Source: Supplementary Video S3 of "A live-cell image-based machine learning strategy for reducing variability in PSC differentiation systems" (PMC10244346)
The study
The authors turn human pluripotent stem cells (PSCs) into cardiomyocytes in culture plates, film unlabelled living cells by bright field throughout, and ask what the images say about how differentiation is going. In the general protocol, CHIR99021 (activates Wnt signalling) is given from day 0 for 24-48 h, the Wnt inhibitor IWR1 for 48 h in the day 4-6 stage, and insulin-containing medium from about day 7.

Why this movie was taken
It follows one whole well over days, so that cells can be traced between the starting PSC colonies and the final stain. The frames are stitched tiles, hence the grid and stepped black border; the curved well edge shows in places. Grey frames are bright field. The last frame, labelled D9, is fluorescence: cTnT (green, cardiomyocyte marker) and Hoechst (cyan-blue, nuclei). Day labels run from D0 to D9. Scale bar 2 mm. The cell line, CHIR dose and frame interval are not given for this movie.

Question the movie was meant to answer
How do the cells in the well change in position and arrangement over the days, and does a cell's starting place relate to its final cTnT staining?

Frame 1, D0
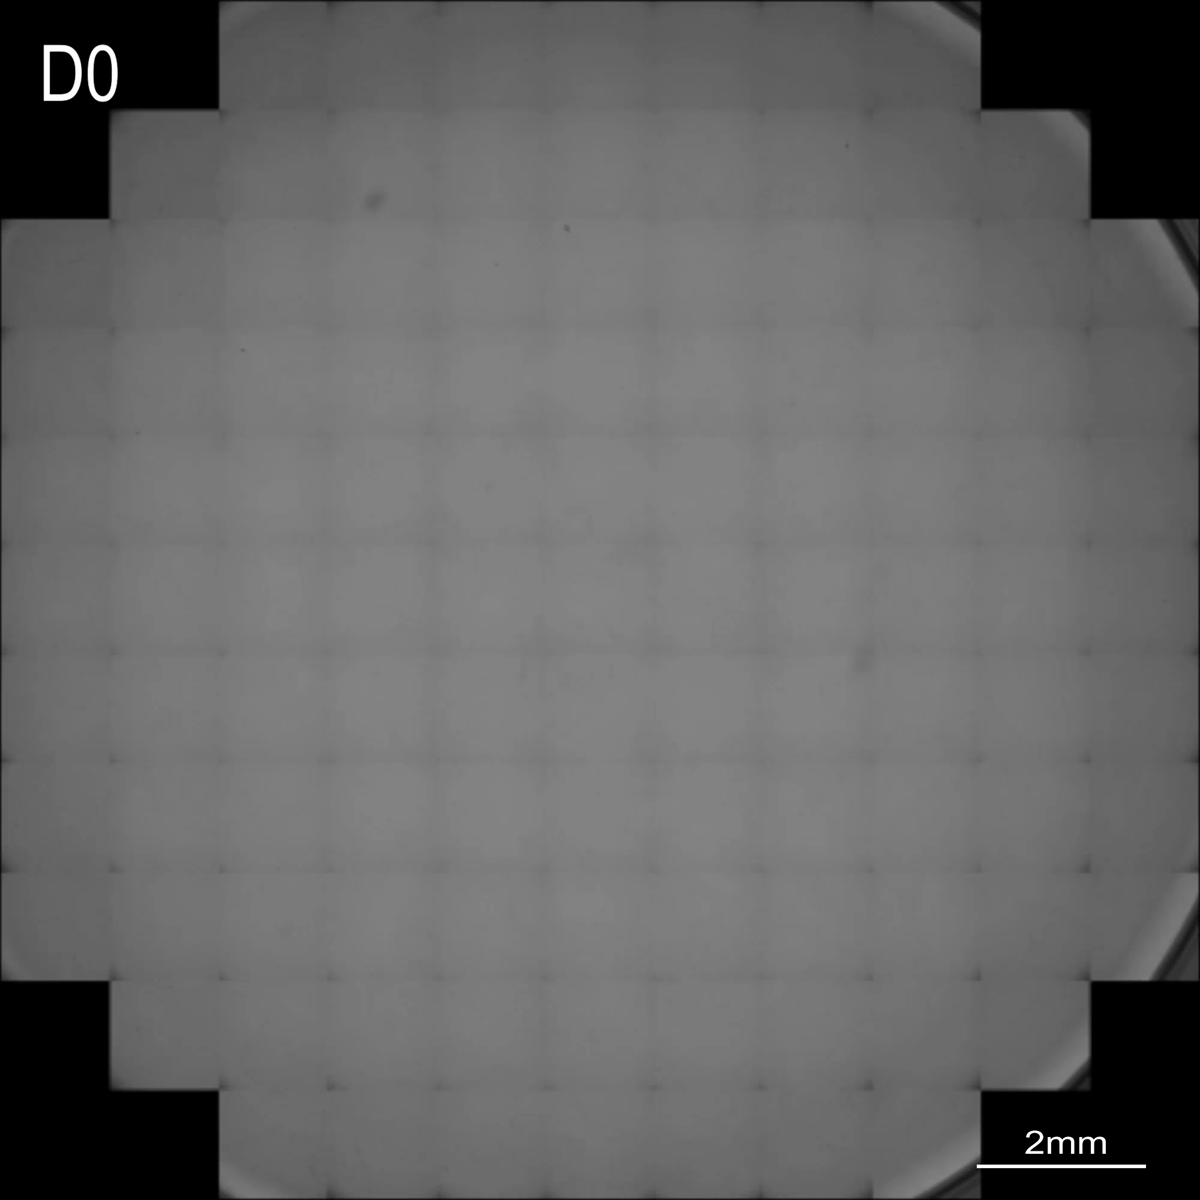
The well holds human pluripotent stem cells, which normally grow as flat epithelial colonies joined by E-cadherin. CHIR99021 inhibits GSK3, so β-catenin accumulates and, as known from other work, pushes the cells through a primitive-streak-like state (Brachyury on) into mesoderm. The cells loosen their epithelial junctions and can migrate as they do so. IWR1 later stabilises Axin and shuts Wnt signalling down, which lets cardiac mesoderm progress to NKX2-5-positive progenitors and then to cardiomyocytes building sarcomeres with cTnT. Cells that receive too much or too little Wnt signal tend to take other fates, and local density, colony edges and neighbour signals can shift that response even in one shared medium. The experiment therefore asks whether a cell's starting place predicts its final cTnT staining, or whether movement and proliferation scramble that map.

At D0 the cells have built no thick structure: the well floor is almost evenly grey, with no dense ridges or clumps. That fits thin, unpigmented cells that barely alter transmitted light, probably stem cells at or near the start of CHIR. A barely detectable mottle of slightly paler islands may mark bare floor between colonies, so an even grey should not be read as a confluent sheet. Colony borders are not resolved well enough to trace, and the frame says nothing about fate.

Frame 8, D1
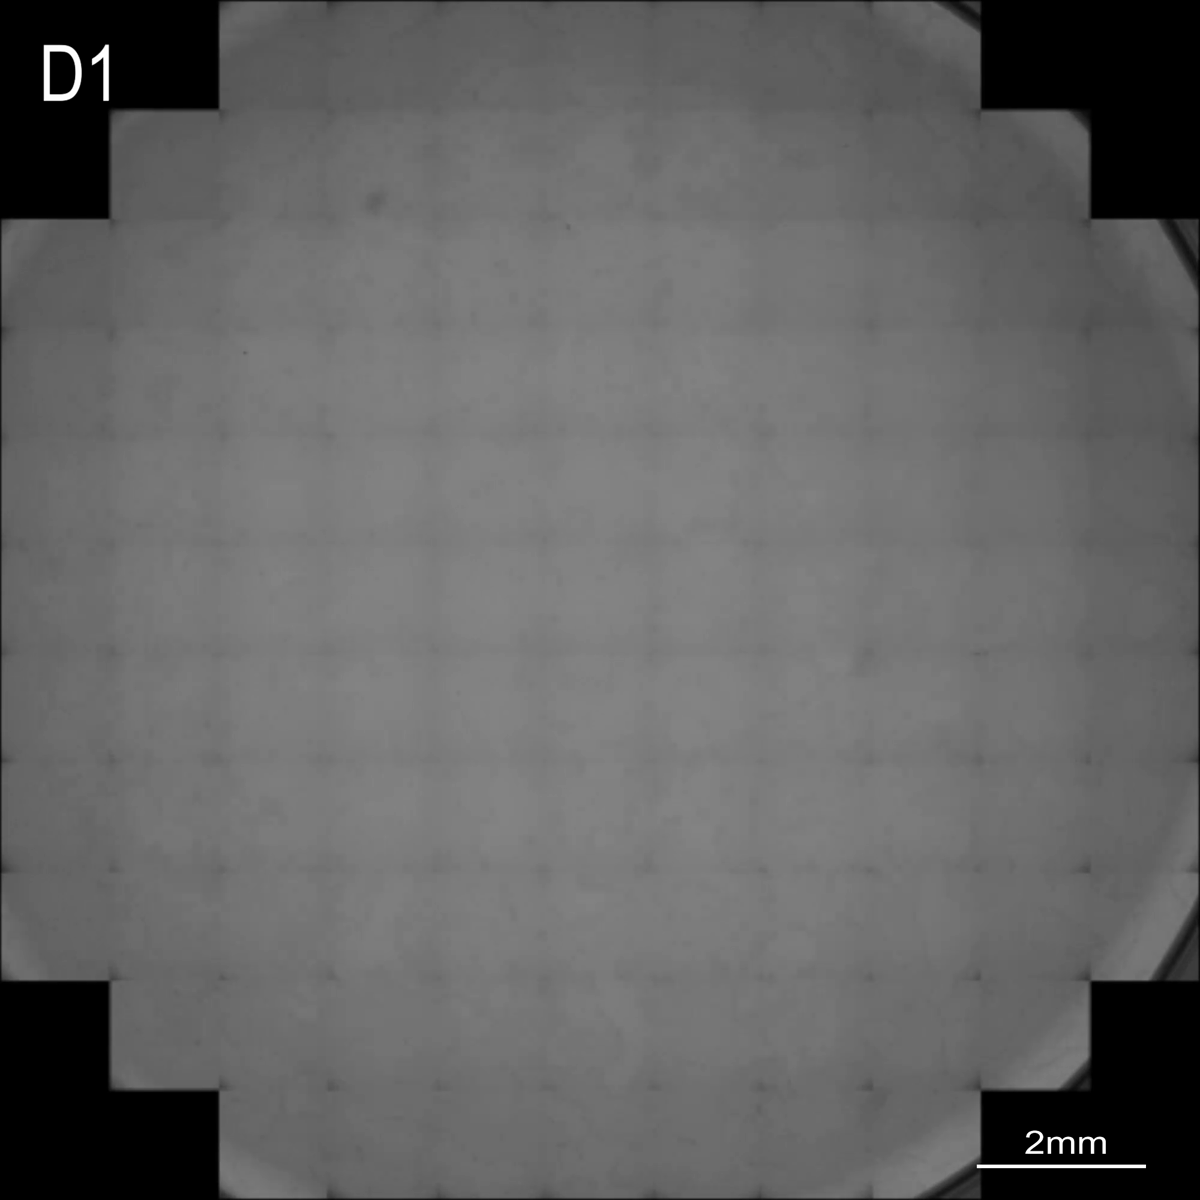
By D1 the cells probably still keep the arrangement they had at D0, but it has become a little easier to see. The faint D0 mottle sharpens in one step into paler islands a few hundred micrometres across, lying where the D0 frame was already slightly paler. They are probably bare floor between colonies, and the colonies around them absorb or scatter slightly more light than before. In bright field this means local differences in thickness, packing or cell rounding. Under CHIR, human PSCs are known from other work to move toward mesoderm, with Brachyury appearing first at colony edges at 24 h (PMC13108843), while they divide and some detach and die. Any of these could thicken or loosen the colonies, and I cannot separate them here.

The islands are still weak, and the bright rim along the well wall has widened too, so a changed medium meniscus or focus may contribute. There are no ridges and no traceable long-distance movement, so the starting map has not visibly been rearranged.

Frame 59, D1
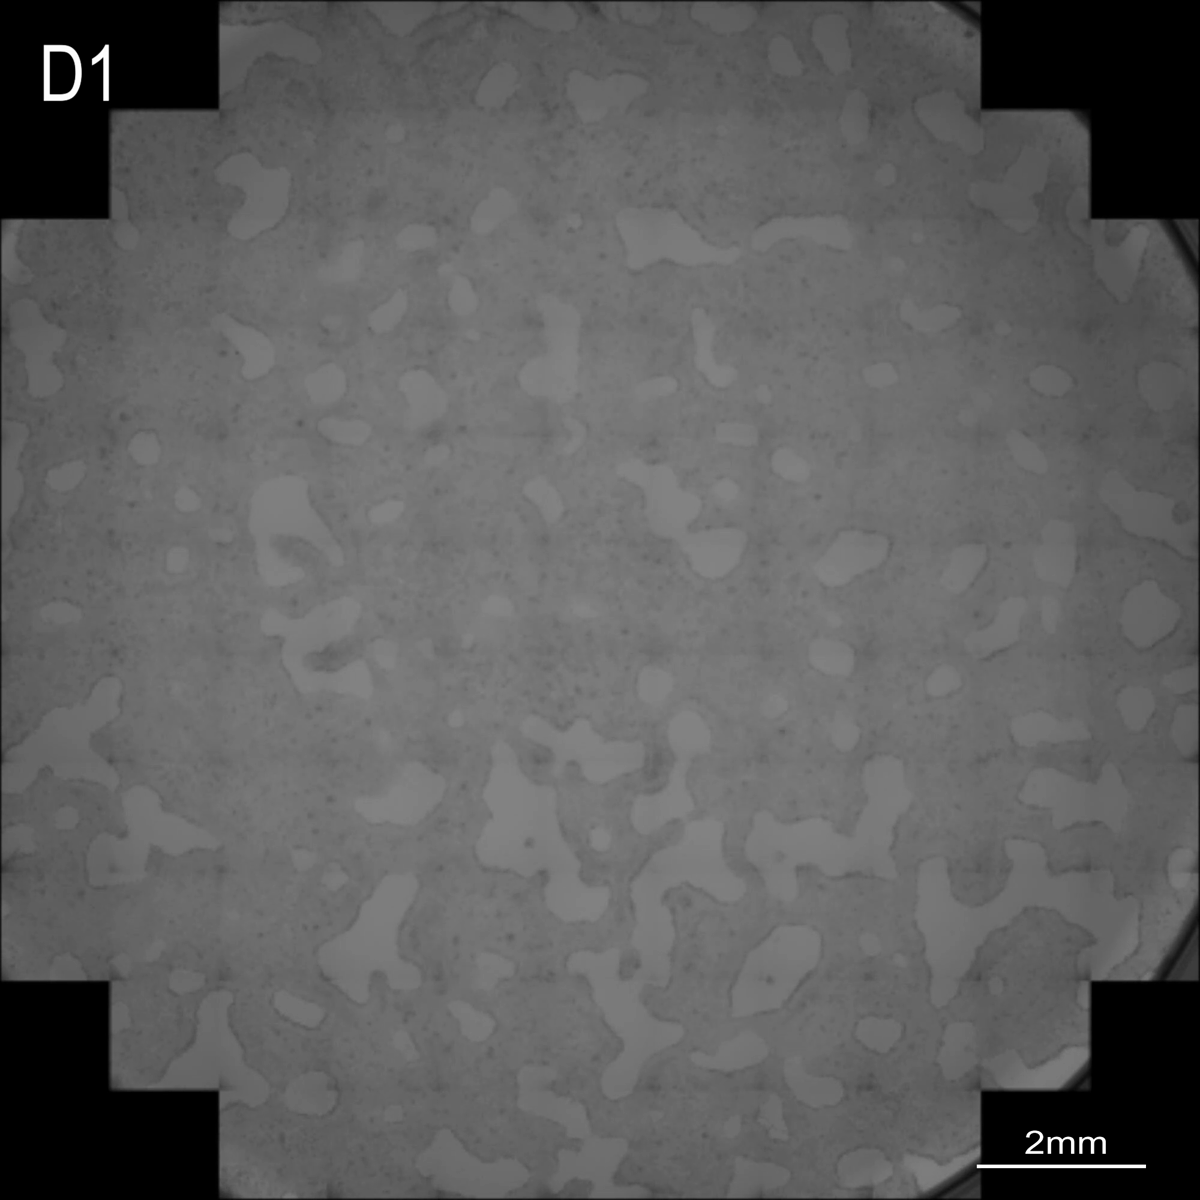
The cell layer now resolves into a connected sheet broken by smooth lighter islands, most likely bare floor between merged PSC colonies. The islands emerge faintly and sharpen in place. Their floor stays about as bright as at D0 while the surrounding sheet darkens steadily, by about 8% in all, so the colonies are probably growing denser, thicker or rounder; a focus change alone would not darken only the cells. The islands also widen slightly, by roughly a tenth in apparent area late in the interval. Small retraction of colony edges would do that, as reported for human PSC colonies after CHIR, where contractility rises (PMC13108843), but the sheet does not tear open or move over long distances.

Later in the interval dark specks spread through the sheet and dark rims mark many gap edges. The specks are probably rounded, dying or piled-up cells, and the rims thicker colony margins. Colony geometry thus becomes a readable starting map, with gaps larger and more joined in the lower half.

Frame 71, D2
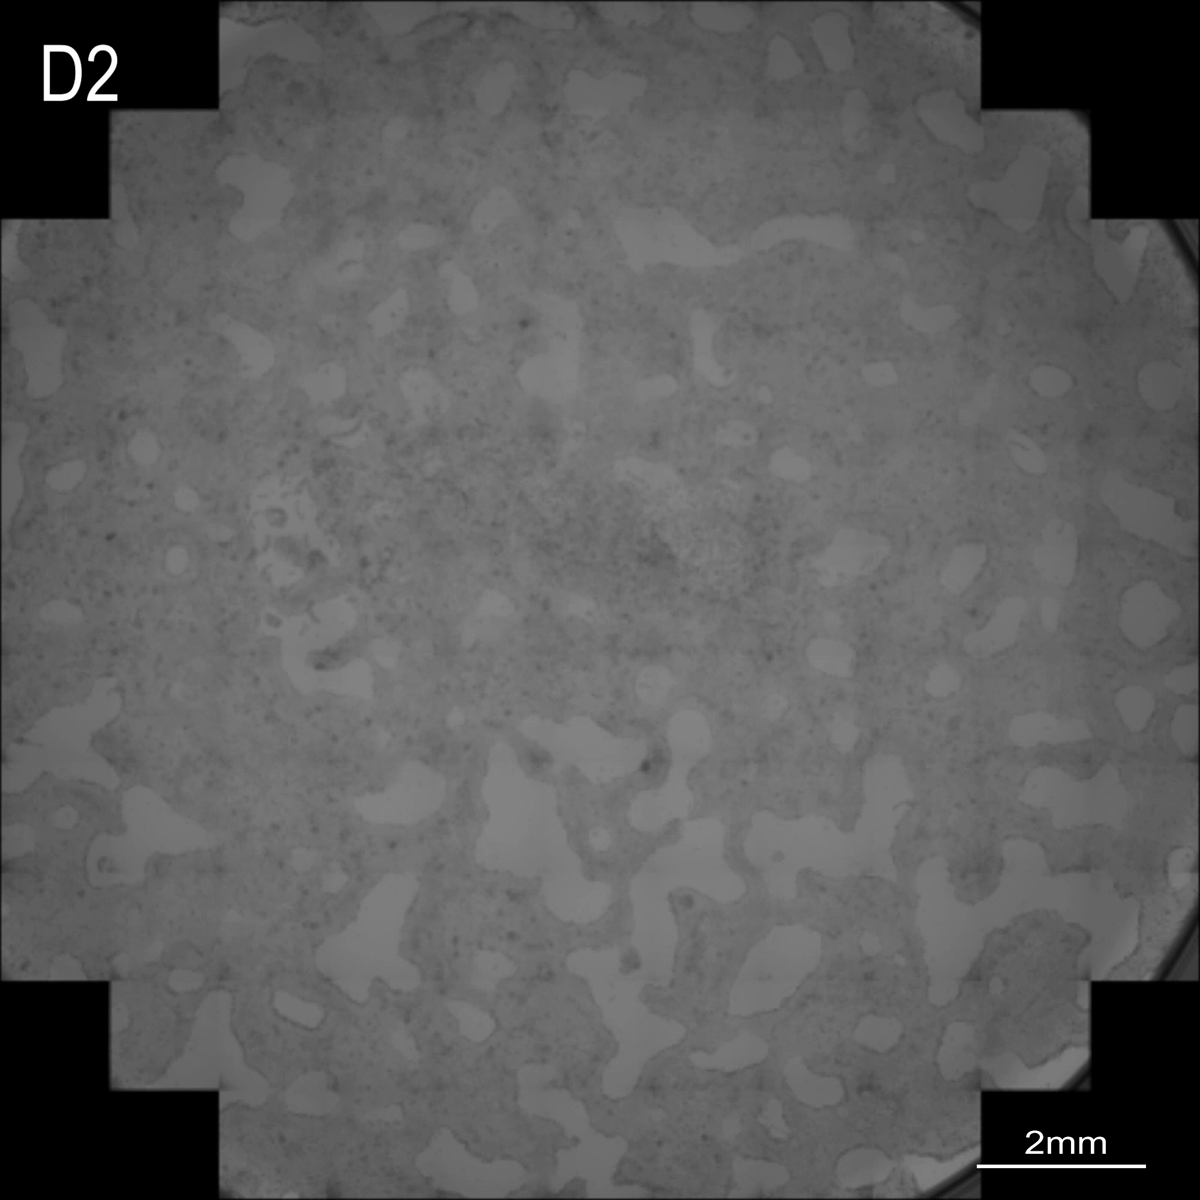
The sheet keeps its overall architecture, but the cells in the central and left-central well are disturbed. Dark specks now crowd there, the two-lobed central gap has become hard to see, and small clumps dot a large gap on the left. Nearly all of this appears in one step as the label turns to D2, then barely changes, which is too abrupt for steady migration. Most likely a medium exchange, perhaps CHIR withdrawal, dislodged loosely attached or dying cells and swept them to the centre, where some settled over bare floor. Most gaps elsewhere widen slightly rather than close and their floor stays bright, so cells have probably not yet spread into them.

Gap outlines otherwise hold their places, so the starting map largely survives. Locally, two upper gaps have merged where a narrow cell bridge disappeared, by detachment or retraction, and a strand beside a lower-central gap now carries a compact dark clump, perhaps loose cells lodged on it or local bunching. The dark rims along gap edges have mostly gone, perhaps because margin cells flattened or loosened, though focus could do this. Nothing here reports fate.

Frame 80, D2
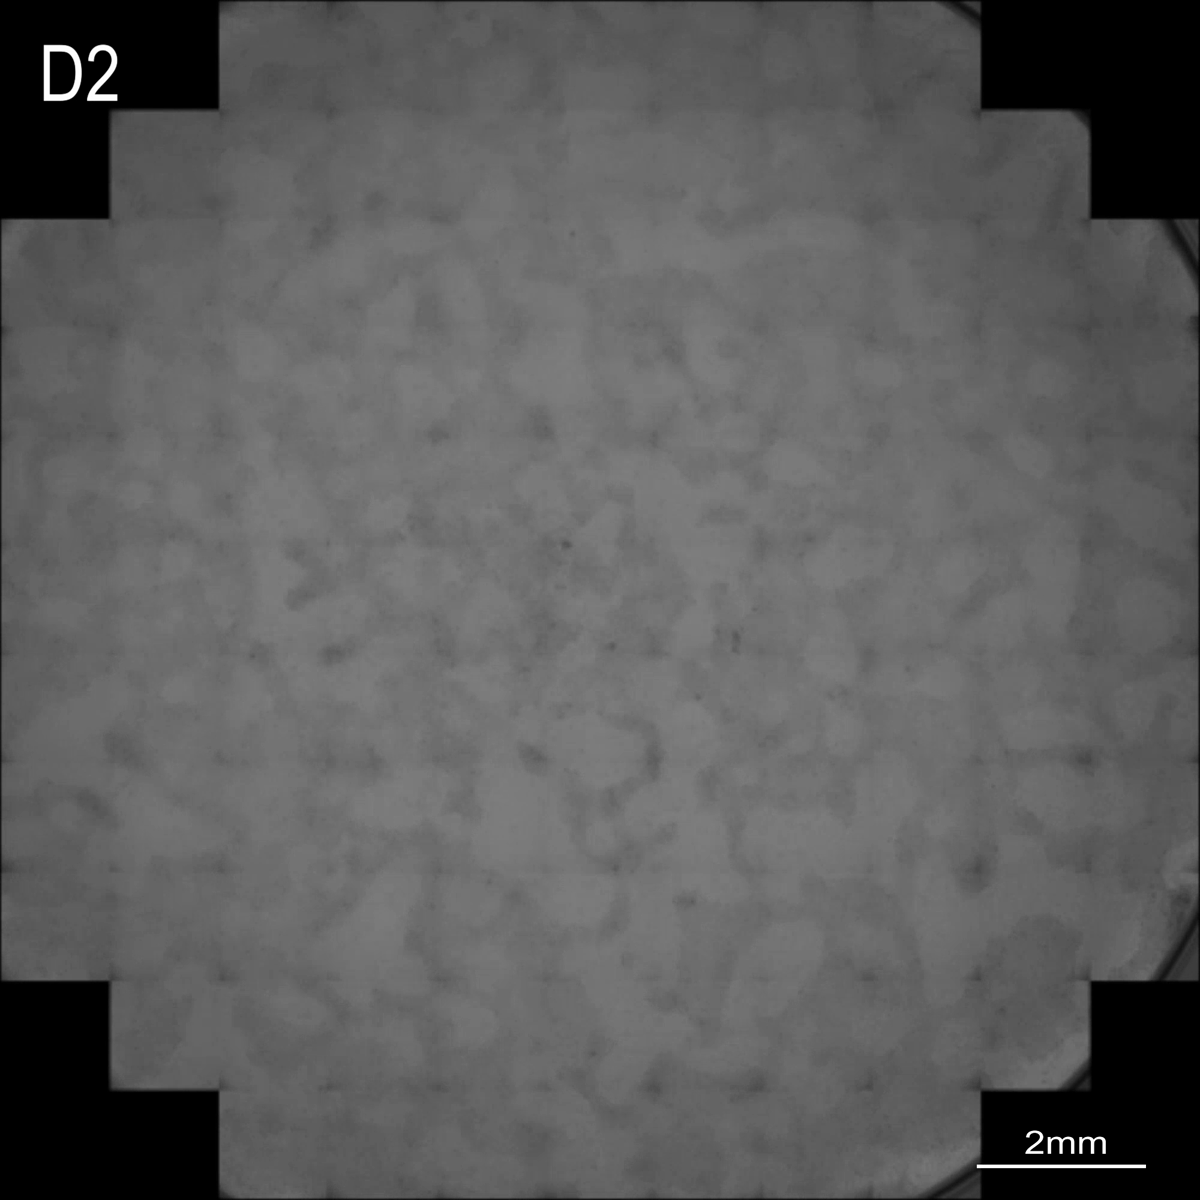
The cell layer loses most of its loose material and its colony margins begin to dissolve, so cells are probably starting to spread onto the bare floor between colonies. Both happen in one step early in the interval. The dark specks that crowded the centre vanish and the paler central gap reappears beneath, which supports my earlier idea that detached or dying cells had been swept there; a medium exchange probably washed them off. At the same step gap edges that were crisp turn soft, and the gap floor loses a few percent of its brightness while the colonies hardly change. The remaining specks stay sharp, so lost focus is not the whole explanation.

The layer then holds almost still until a second abrupt step at the end, when gap margins fade further across the whole well. In other work, human PSCs under CHIR complete their epithelial-mesenchymal transition at about 50-52 h (PMC13108843), which would free margin cells at about this time. Medium or focus may add to the softening. Large lower gaps remain recognisable in place, so the starting map survives, and the strand beside the lower-central gap is again a curved band.

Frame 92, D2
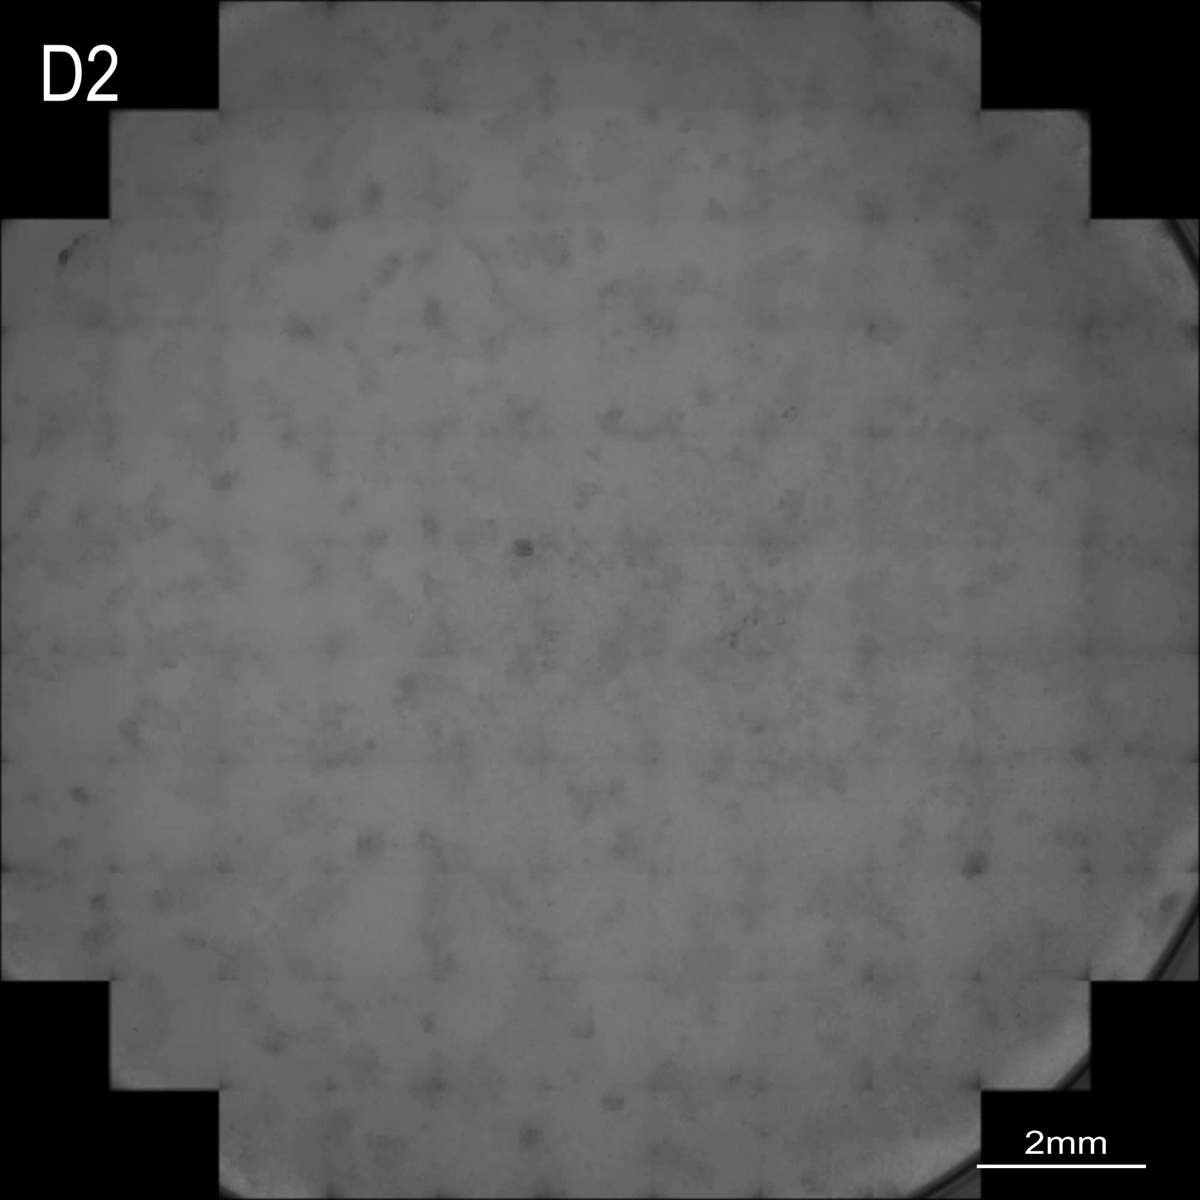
The cell layer passes from a gapped colony sheet to nearly continuous cover, most likely because mesoderm-like cells leave the colony margins and fill the floor between. The gap floor keeps dimming while the colonies do not, so the two grow alike. Dark, crumbly material meanwhile builds up over the central well in stages; these are probably rounded, shed or piled-up cells.

In the last step much of that material goes, the curved lower-central band and nearly all gap outlines disappear, and small, compact dark clumps lie scattered across a nearly even layer. A medium exchange and an unrecorded pause would allow this, and a focus change may hide surviving borders. The break is not complete, though. The broad pattern carries across the step after a small shift of the whole well, about 0.1 mm, and the sites of the old gaps are still slightly paler. The dark clumps avoid those sites, so they sit on former colony ground, perhaps where dense colonies bunched up as their margins thinned. One dark patch at lower right persists, but could be a mark on the plate. Neighbourhoods can therefore still be followed, although colony outlines cannot, and nothing yet indicates fate.

